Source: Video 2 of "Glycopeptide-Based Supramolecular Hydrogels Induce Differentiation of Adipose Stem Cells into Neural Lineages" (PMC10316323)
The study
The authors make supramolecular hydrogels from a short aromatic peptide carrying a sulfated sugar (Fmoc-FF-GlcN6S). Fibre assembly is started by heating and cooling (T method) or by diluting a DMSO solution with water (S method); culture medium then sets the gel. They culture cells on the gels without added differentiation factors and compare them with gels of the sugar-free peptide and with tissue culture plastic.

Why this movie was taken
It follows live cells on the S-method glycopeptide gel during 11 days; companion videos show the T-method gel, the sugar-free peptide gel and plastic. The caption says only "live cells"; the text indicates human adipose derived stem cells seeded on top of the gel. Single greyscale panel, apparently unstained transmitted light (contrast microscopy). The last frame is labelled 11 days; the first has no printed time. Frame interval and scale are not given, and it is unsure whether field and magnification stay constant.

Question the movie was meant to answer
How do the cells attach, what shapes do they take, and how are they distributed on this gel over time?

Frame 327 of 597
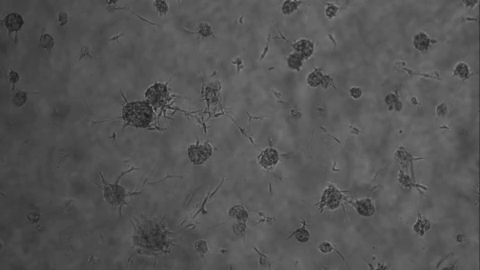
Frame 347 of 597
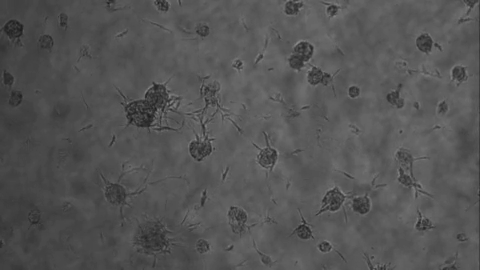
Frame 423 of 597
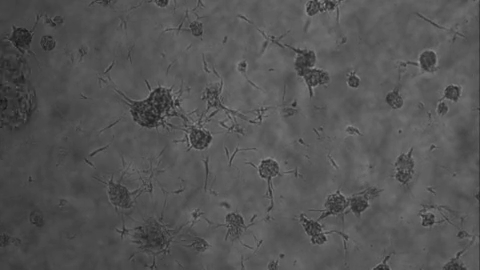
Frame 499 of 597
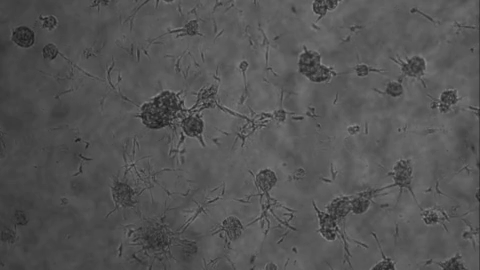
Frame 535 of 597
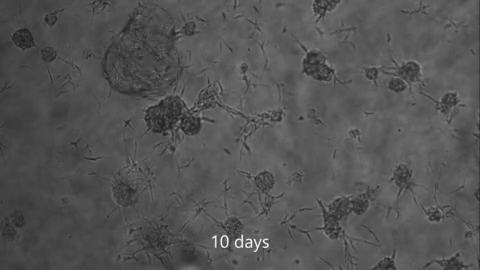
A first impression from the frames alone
A whole spheroid relocates toward its own new outgrowth after losing the opposite one. The notes describe the tail of this spheroid but not the movement of its core. Until about frame 347 it carries upper spikes, and a chain from the fan-like cluster nearly reaches it. The chain then shortens, the upper spikes disappear, and a downward tail grows and branches. Over the same period the rounded core shifts steadily toward the tail, by more than its own diameter by the end. The heart-shaped spheroid moves the opposite way, and the blurred bottom spheroid and lower-left aggregate barely move along this axis, so stage drift is not the explanation. Inference: the aggregate reverses its polarity and is towed as one body by leader-like cells in the tail. Traction through those cells is not measured.

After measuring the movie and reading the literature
A ball of stem cells changes place
A ball of stem cells on a soft gel slid by more than its own width toward one side at about the time a strand on its other side came loose, and its long branched tail grew mostly after the slide had begun; what drove the move was not tested.

Human fat-derived stem cells on this soft gel gather into spiky balls. The first reader saw one ball move toward a new tail after losing spikes on the other side, and inferred towing by leader cells in that tail.

No test of force is possible here: there are no beads and no cuts, and the strand sequence was examined in one ball only.

The movement is real. After 90 frames of rest the core goes about 25 pixels down, with a diameter near 20. The field is still, the background beside the core does not move, and the heart-shaped neighbour goes the other way. One shifted background tile contains a neighbouring aggregate that moves. Movement is not exceptional, however: 11 of 16 tracked aggregates shift by at least 15 pixels in days 8-11.

The order speaks against the big tail as the starter. An upper strand holds until about frame 369; a thin thread runs below. The core starts at frame 353-360 and is fastest at 370-380, as the upper strand goes. The long tail comes later: it meets a standing spindle cell near 388, branches until 500, and the core slows meanwhile. The tail is thus partly recruited cells. Thin lower cells were present early and may have pulled.

Across aggregates, motion and protrusions point the same way in 16 of 16 (days 8-11), less clearly in 19 of 29 (days 2-3), and more than for tracks placed elsewhere. The central ball alone is weak (0.07). Protrusions seemed to follow motion in 14 of 16, and I first read this as outgrowth lagging. A control took that away: with the surroundings frozen, the same sign appears, because bodies move toward places where cells stand. I therefore make no general claim about lag.

My reading, inferred: opposing strands held the ball, the upper one yielded, and lower cells drew it down. Onset slightly before visible detachment and more than 100 frames of slow motion speak against simple recoil. Attraction toward neighbours is an equal rival (0.4 each).

Companion movies hold no comparable spheroids. The paper shows static aggregates with strands in Figure 4 and a spiky one in Figure 6, and reports no motion. The nearest paper opened shows cancer clusters moving bodily toward each other with outgrowths, dependent on contractility (PMC10483614). What is left as new is one sequence in one stem cell spheroid. Cutting the upper strand, with beads in the gel, would test it.

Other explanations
1. First reader: cells of the new tail tow the body. For: direction agrees; thin thread and short spikes lie below at or before onset. Against: long tail forms after onset, speed falls as it peaks. Long tail as initiator 0.1; early thin lower cells contributing 0.5 (overlaps with the best explanation). 2. General coarsening: aggregates are drawn to neighbours or to standing cells by chains or soluble cues. For: 11 of 16 shift by 15 px or more, several merge; frozen-surroundings control shows that they move toward places where cells stand; a bridge to the lower aggregate by frame 500. Against: the central spheroid has not merged by 597. 0.4; may act together with strand loss. 3. Gel flow or deformation: adjacent tiles still, heart opposite; shifted tile attributed to an aggregate. 0.04. 4. Stage drift or splice in 327-597: 0.01. 5. Cells redistributing inside a fixed ball: step correlation 0.94 or more and the top edge moves too. 0.03.

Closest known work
Nearest opened: PMC10483614 (passages): cancer cell clusters in Matrigel, including MG-63, move as bodies toward each other with actin protrusions and multicellular outgrowths; with ROCK/contractility blocked, cells leave in chains but the bulk stays. Same: whole-body displacement with outgrowths and merging. Differs: cancer cells in 3D rather than stem cells on a soft gel; no strand-loss sequence in the passages read. Also opened: PMC10189430 (passages): MSC spheroids in alginate fuse via bridges of migrating cells; fixed time points, no core tracking in passages read. Not opened: PMC4046657 (MSC spheroids on chitosan), PMC4607978 (tumour cluster aggregation). Running spheroids on soft substrates: from memory, not found. Left as new: one recorded sequence (strand loss, body motion, then long tail) in a human fat-derived stem cell spheroid.

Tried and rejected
Claim that outgrowth generally follows motion by about 11 h: 14-15 of 16 aggregates, beats swap and transplant nulls, but frozen surroundings reproduce the sign and part of the size; withdrawn. Synthetic leads of +40 and -40 frames were recovered, so the lag method works but does not remove this geometry. Bootstrap peak reached the searched edge (-80). Alignment with future motion alone (mean cosine 0.37; past 0.44) would have looked like towing. Sector ridge signals noisy from passing cells; kymograph used. Label detection failed in a check, redone in a check. Days 3 and 8 cannot be joined (background r 0.01-0.19). No physical scale: no bar in this movie.

